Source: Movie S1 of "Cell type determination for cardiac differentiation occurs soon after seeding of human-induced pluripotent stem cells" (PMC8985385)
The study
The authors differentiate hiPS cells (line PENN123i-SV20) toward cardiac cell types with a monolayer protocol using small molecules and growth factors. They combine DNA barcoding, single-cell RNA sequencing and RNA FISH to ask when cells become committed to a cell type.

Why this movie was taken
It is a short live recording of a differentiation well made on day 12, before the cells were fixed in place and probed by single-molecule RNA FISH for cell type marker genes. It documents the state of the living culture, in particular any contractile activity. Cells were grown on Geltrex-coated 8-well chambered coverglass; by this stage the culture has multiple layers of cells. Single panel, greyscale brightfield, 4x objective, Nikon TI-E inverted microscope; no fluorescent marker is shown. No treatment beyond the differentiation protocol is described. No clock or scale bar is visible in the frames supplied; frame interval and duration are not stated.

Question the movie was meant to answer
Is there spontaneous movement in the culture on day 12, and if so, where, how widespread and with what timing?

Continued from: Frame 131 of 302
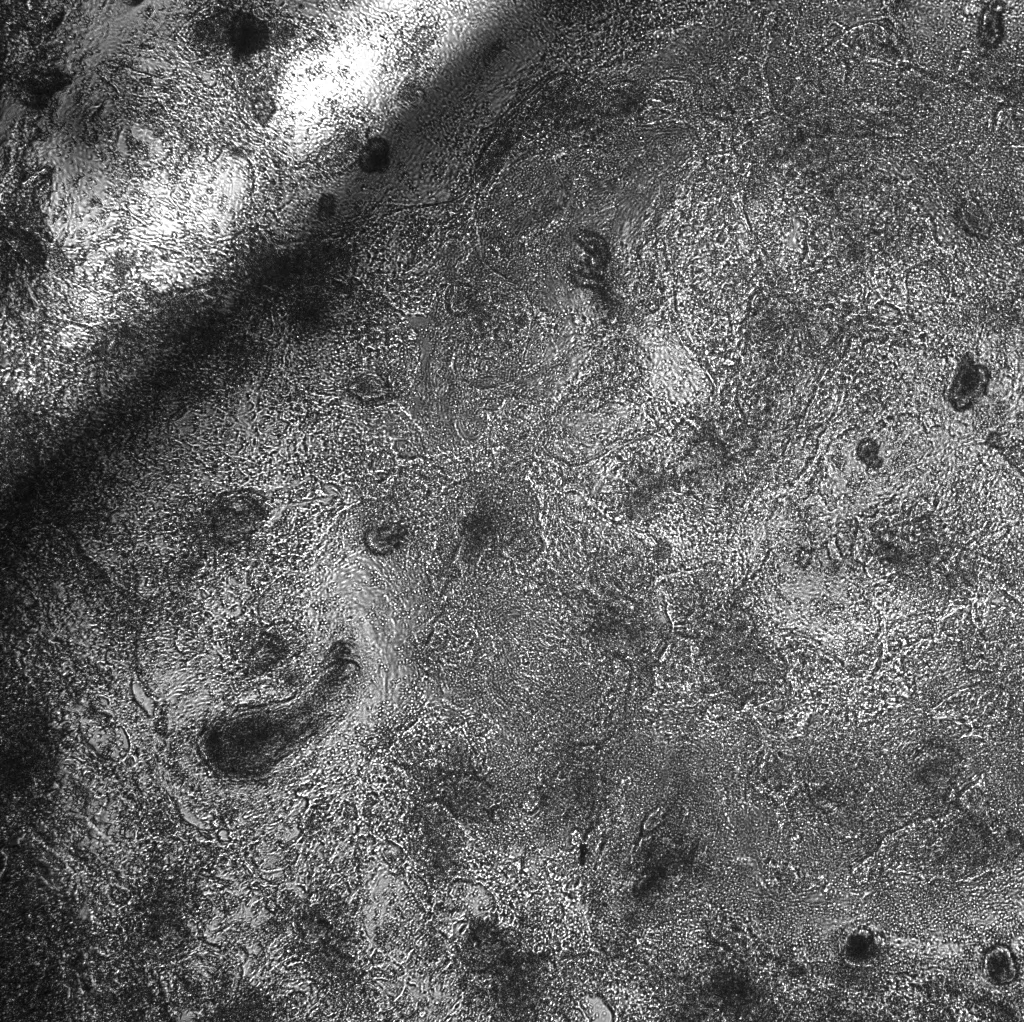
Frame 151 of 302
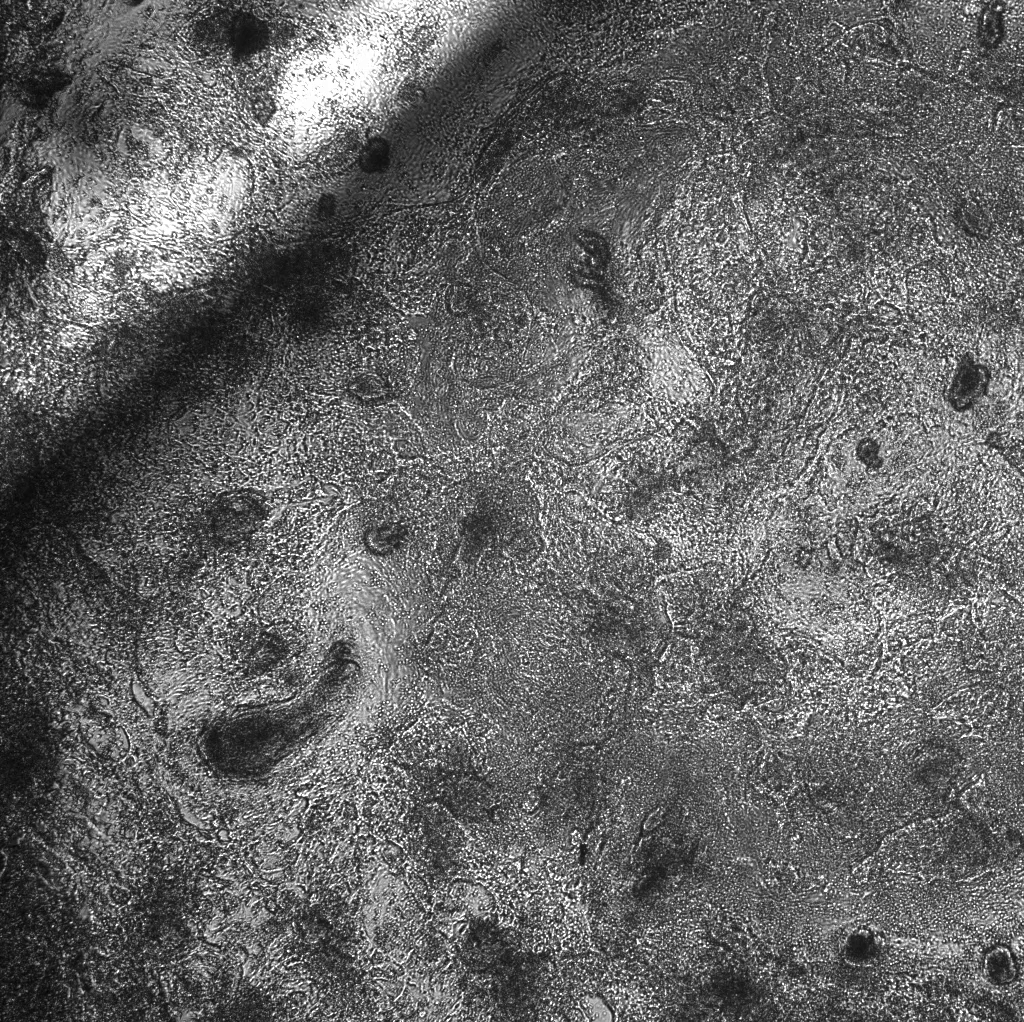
The culture completes its relaxation and returns to rest. The swirling tract, last to let go, loses most of its remaining shift by about frame 140. Elsewhere only a slow tail is left, shrinking from about a tenth to about a twentieth of the beat's displacement by the midpoint of the recording. No new focus draws inward.

A fast recoil followed by a slow creep back suggests two processes. The quick part probably reflects calcium removal and cross-bridge detachment, and the slow part the viscous settling of matrix and overlying cells that had been pulled out of place. Residual active tension would look similar. Because the sheets come back to their earlier positions, the muscle neither stays contracted nor tears its attachments. The ridge, which did not follow the contraction, is also unchanged.

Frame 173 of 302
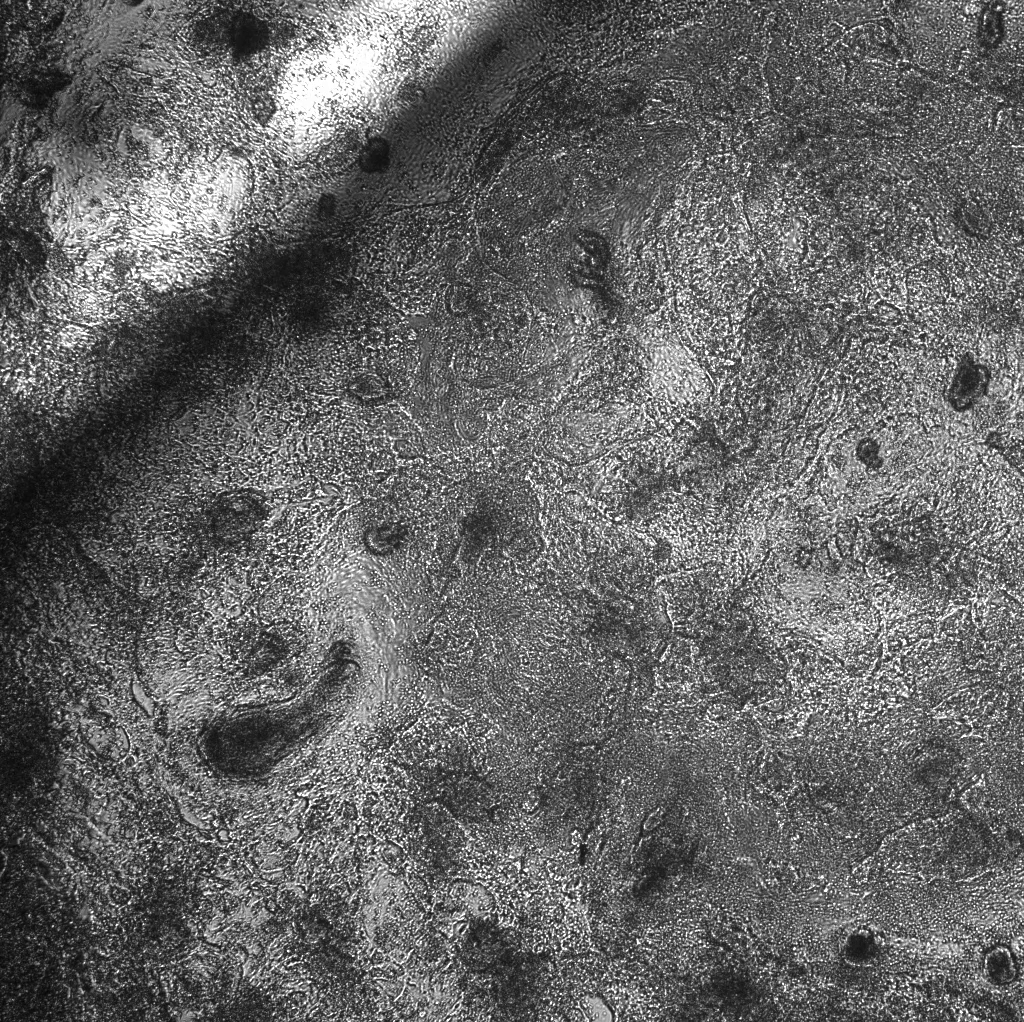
The culture is in a resting pause after its first beat. The foci that drew inward are quiet together, including the central sheet, the border patch and the swirling tract, and only the last few per cent of the slow mechanical return is still under way. No patch fires on its own.

The shared silence matters. Independent pacemakers in each patch would be expected to fire at different times, so the common rest fits tissue that waits for one source, probably outside the view, while cells recover excitability and wait for the next depolarisation. The pause is the diastole of working muscle here, rather than evidence that muscle is absent. Tissue that stayed still during the beat, such as the ridge, remains unidentified, because non-muscle cells and firmly restrained cardiomyocytes would both look like this.

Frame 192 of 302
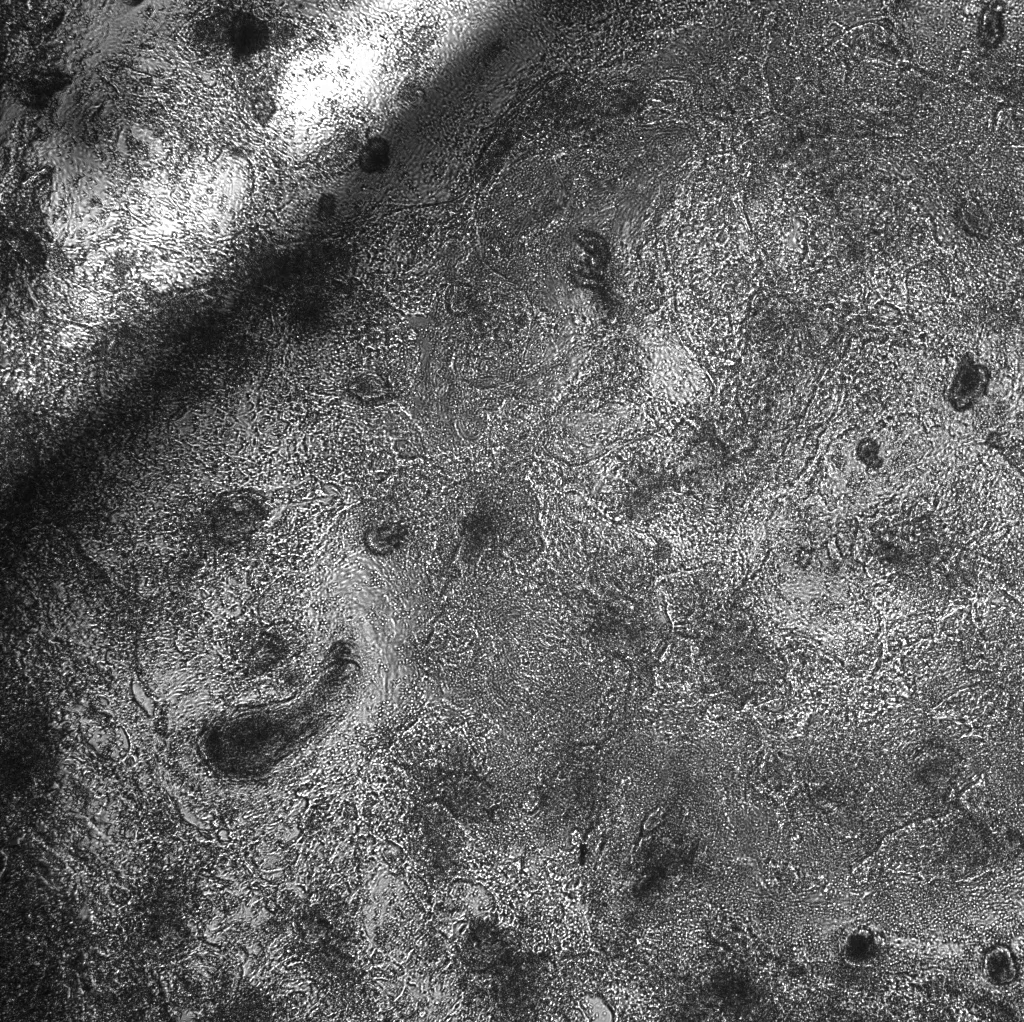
The culture stays at rest between beats. In the granular sheet away from the ridge, the short folds beside the dense patch keep their spacing, as they did during the contraction itself, so little force from the contracting patches reaches this part of the tissue. The patches that did contract are also quiet, with no early, isolated or partial twitch.

A long, clean pause suggests that the source driving this field fires slowly and that few sites within it reach threshold first. In other hiPS cardiomyocyte cultures, spontaneous firing depends on slow depolarisation between beats, but no voltage is measured here. The folds probably mark buckled tissue. Their stillness during both contraction and rest fits non-muscle or firmly anchored cells, although weak muscle beneath them cannot be excluded.

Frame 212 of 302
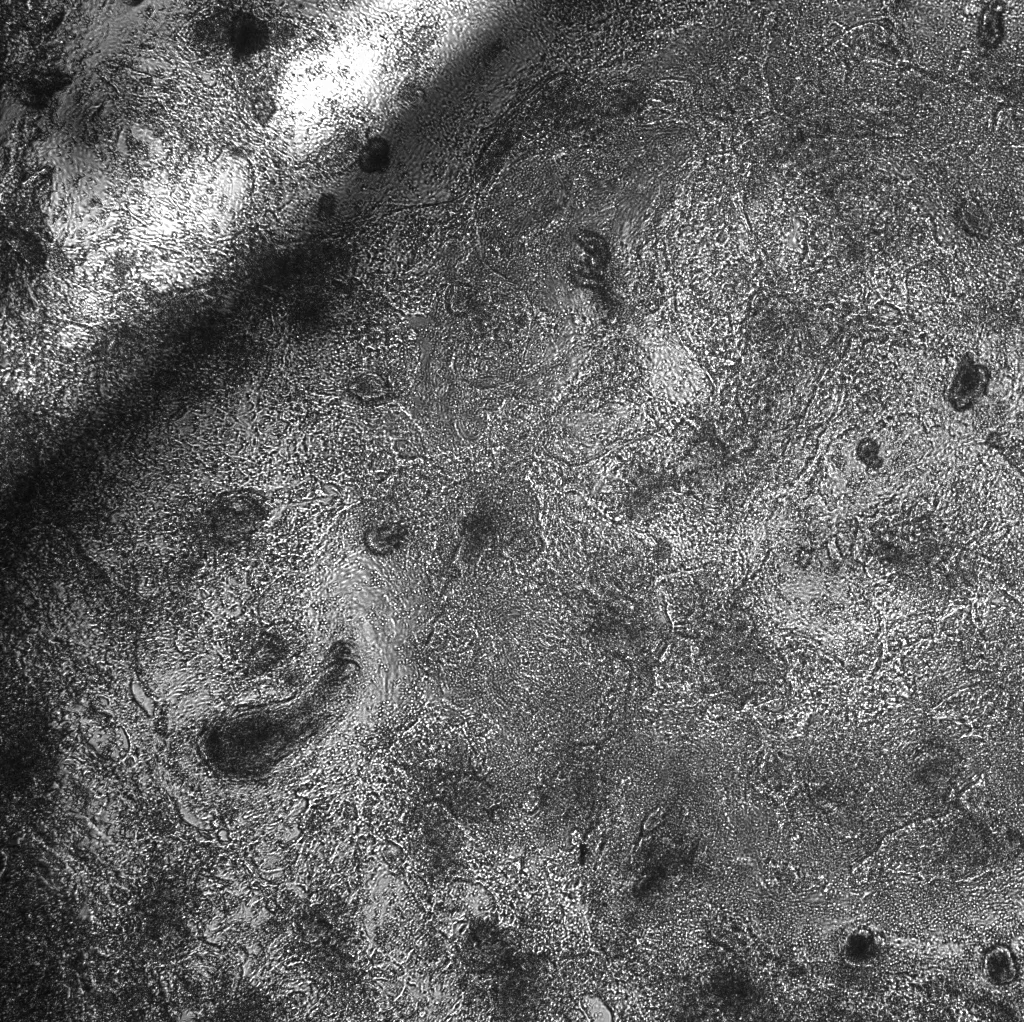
The pause ends and a second contraction begins. The tissue is still until about frame 207; then the same border patch that led the first beat starts to draw in, and by frame 212 it is at about nine-tenths of its full shift. Cells flanking the thick end of the ridge have reached roughly a third, and tissue across the dark band is just starting. The central sheet, the sheet beside the branching seam and the swirling tract have not yet moved.

This onset follows the first by 109 frames. Starting again in the same place, with the same order of spread so far, fits a repeated impulse entering through one route and makes chance twitching of separate patches unlikely. The resting interval before it was about 70 frames, so the muscle spends longer relaxed than contracted. The short folds and the curved ridge are again still while cells elsewhere shorten.

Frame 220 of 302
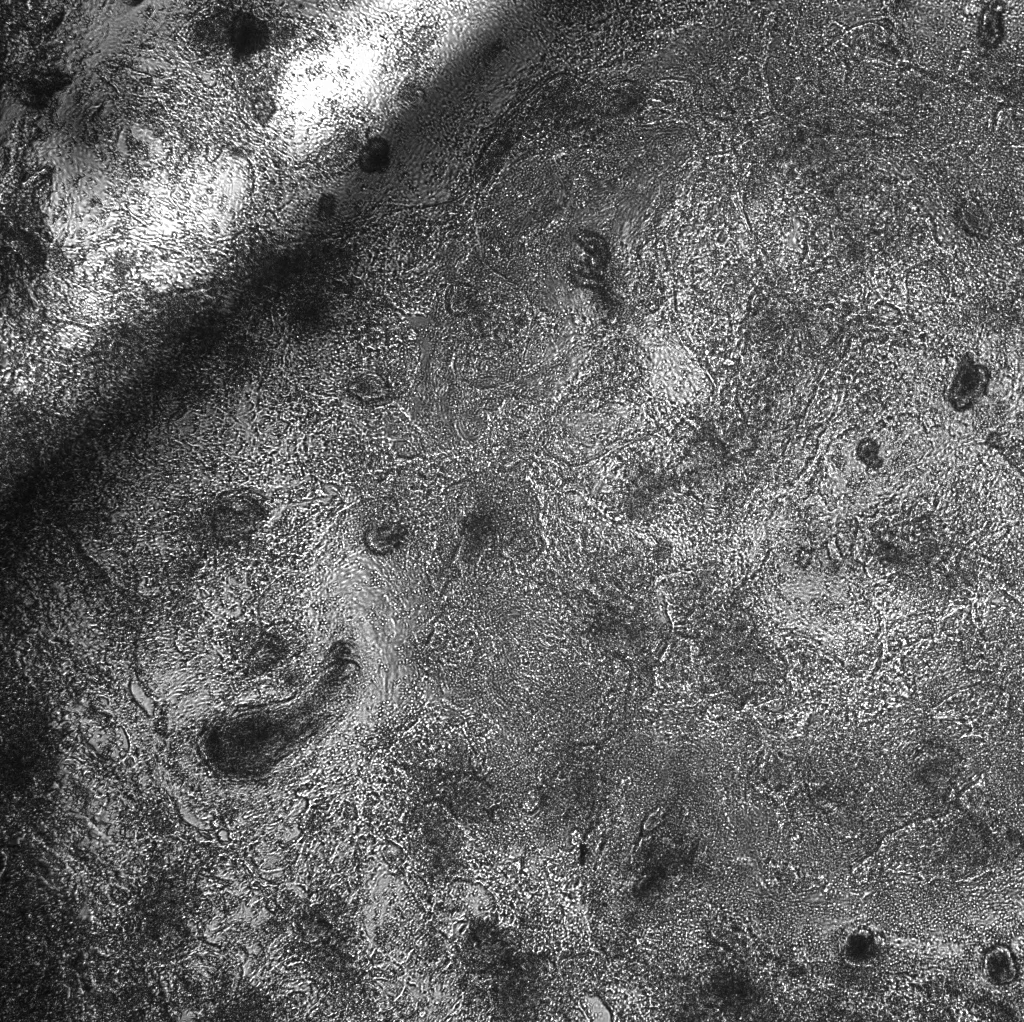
The second contraction spreads along the same route as the first. From the border patch and the flank of the ridge it passes to the tissue on both sides of the dark band, then to the central sheet and the sheet beside the branching seam, and last to the swirling tract. By frame 220 most patches are close to full contraction, with the central sheet at more than nine-tenths and the swirling tract at about seven-tenths. The first and last patches differ by about ten frames in when they shorten.

The repeat shows that the order is a property of the tissue. A conducted impulse with a fixed entry point and fixed bridges of coupled cells would give this, probably slowed or diverted by islands of tissue that do not contract. Such delays are plausible, since non-excitable cells coupled to cardiomyocytes slow conduction in other cultures (PMC7113375). Contraction timing is only a stand-in for electrical timing, because cells may differ in the lag between depolarisation and shortening.

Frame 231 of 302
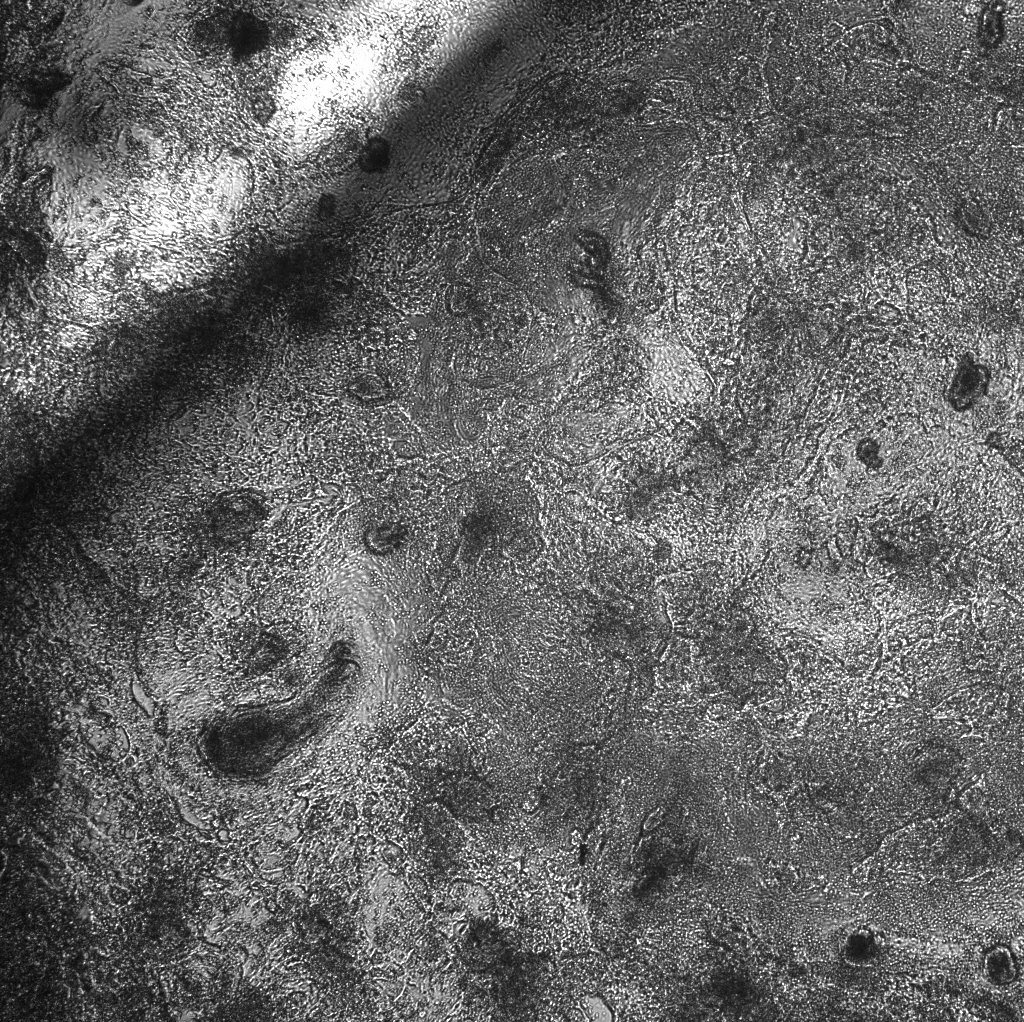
The second beat peaks near frame 221 and relaxes unevenly. Cells again gather toward the same foci, by nearly the same distances and in the same directions as in the first beat. By frame 231 the border patch, the ridge's flank and the tissue across the dark band have recovered most of their shift, and the sheet beside the branching seam about two-thirds. The central sheet still holds about three-quarters of its contraction, and the swirling tract is at its maximum.

The field is therefore partly relaxed and partly contracted at one moment. Late arrival of the impulse explains part of this, and the longer hold in the central sheet and swirling tract explains the rest. Cells in those regions may have longer action potentials or slower calcium removal, or may be less opposed by their neighbours; these are guesses. The curved ridge and the compact clump beside the swirling tract do not join in, so the movement is regional.

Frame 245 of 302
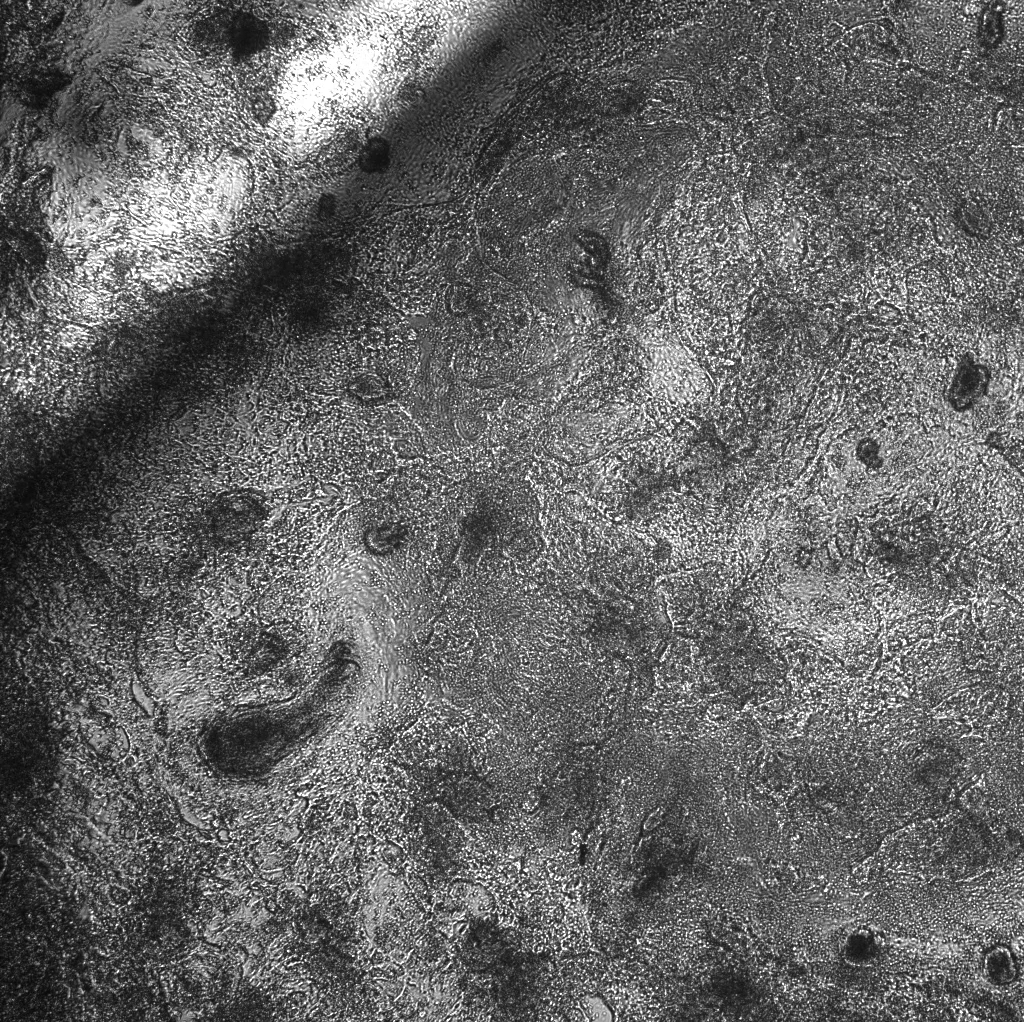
The muscle finishes relaxing from its second beat. The central sheet lets go first, falling from about three-quarters of its shift to about a quarter by frame 235, and the swirling tract follows by about frame 240. By frame 245 most regions are within about a tenth of rest, with the swirling tract slightly behind. The patches move back outward to the positions they held before the contraction.

The recovery repeats the first beat, with a quick recoil followed by a slow tail. From first movement to near-complete recovery, each beat lasts roughly 40 frames across the field, and any single patch stays more than half contracted for about 10 to 24 frames. The field-wide duration therefore reflects both the contraction of each patch and the delay as activation spreads. The short folds and the ridge again show no matching recoil, as expected for tissue that was not shortened or pulled.

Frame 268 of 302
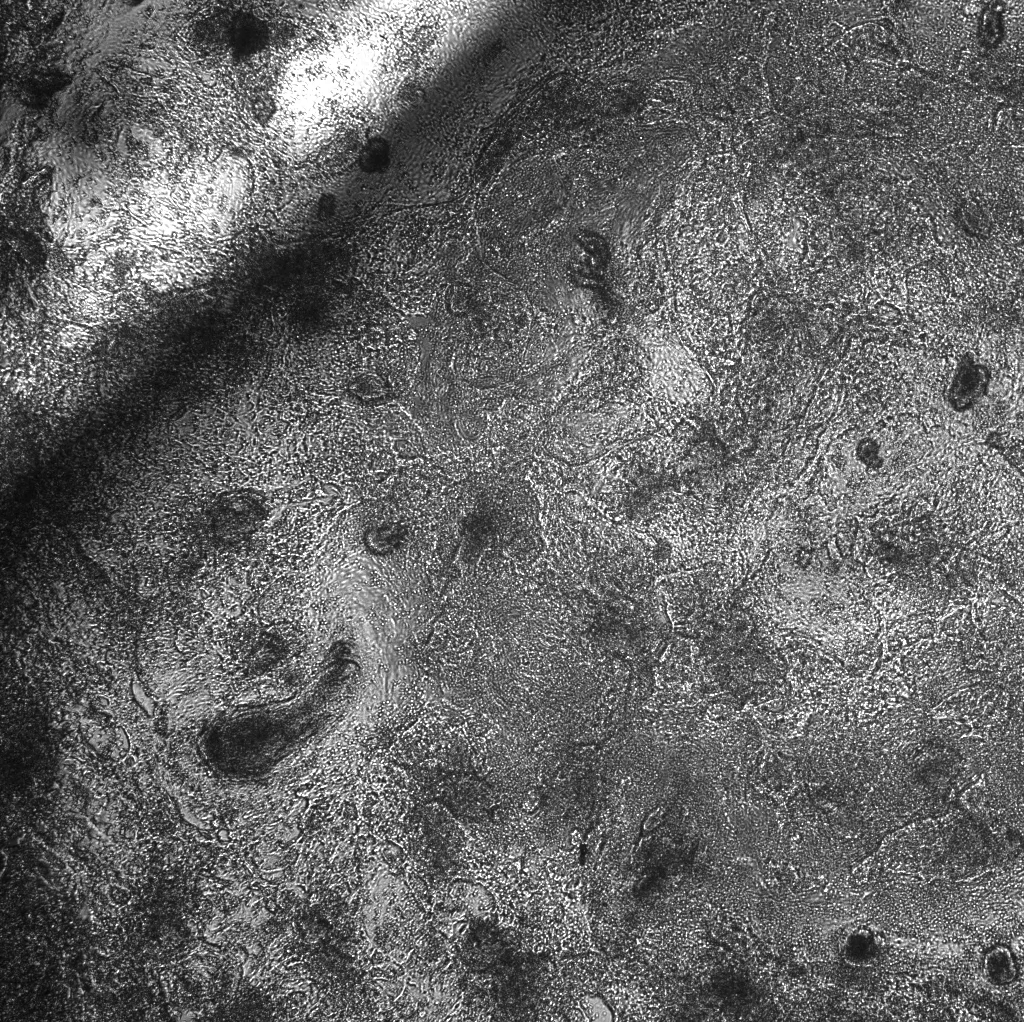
The culture is at rest again after its second beat. The foci in the central sheet, the border patch and the swirling tract stay together at their resting positions, and a slow mechanical tail shrinks from about a tenth to about a twentieth of the beat's displacement. No patch contracts separately.

The tail matches the one after the first beat, so the attached layers settle in the same way each time. It probably reflects viscous recovery of matrix and passive cells after the muscle has released its force, although a little remaining active tension is possible. The silence between beats also argues against many competing pacemakers. In the sheet with the short folds the cells remain still, as they did while other patches contracted, so this region cannot be identified as muscle from movement.

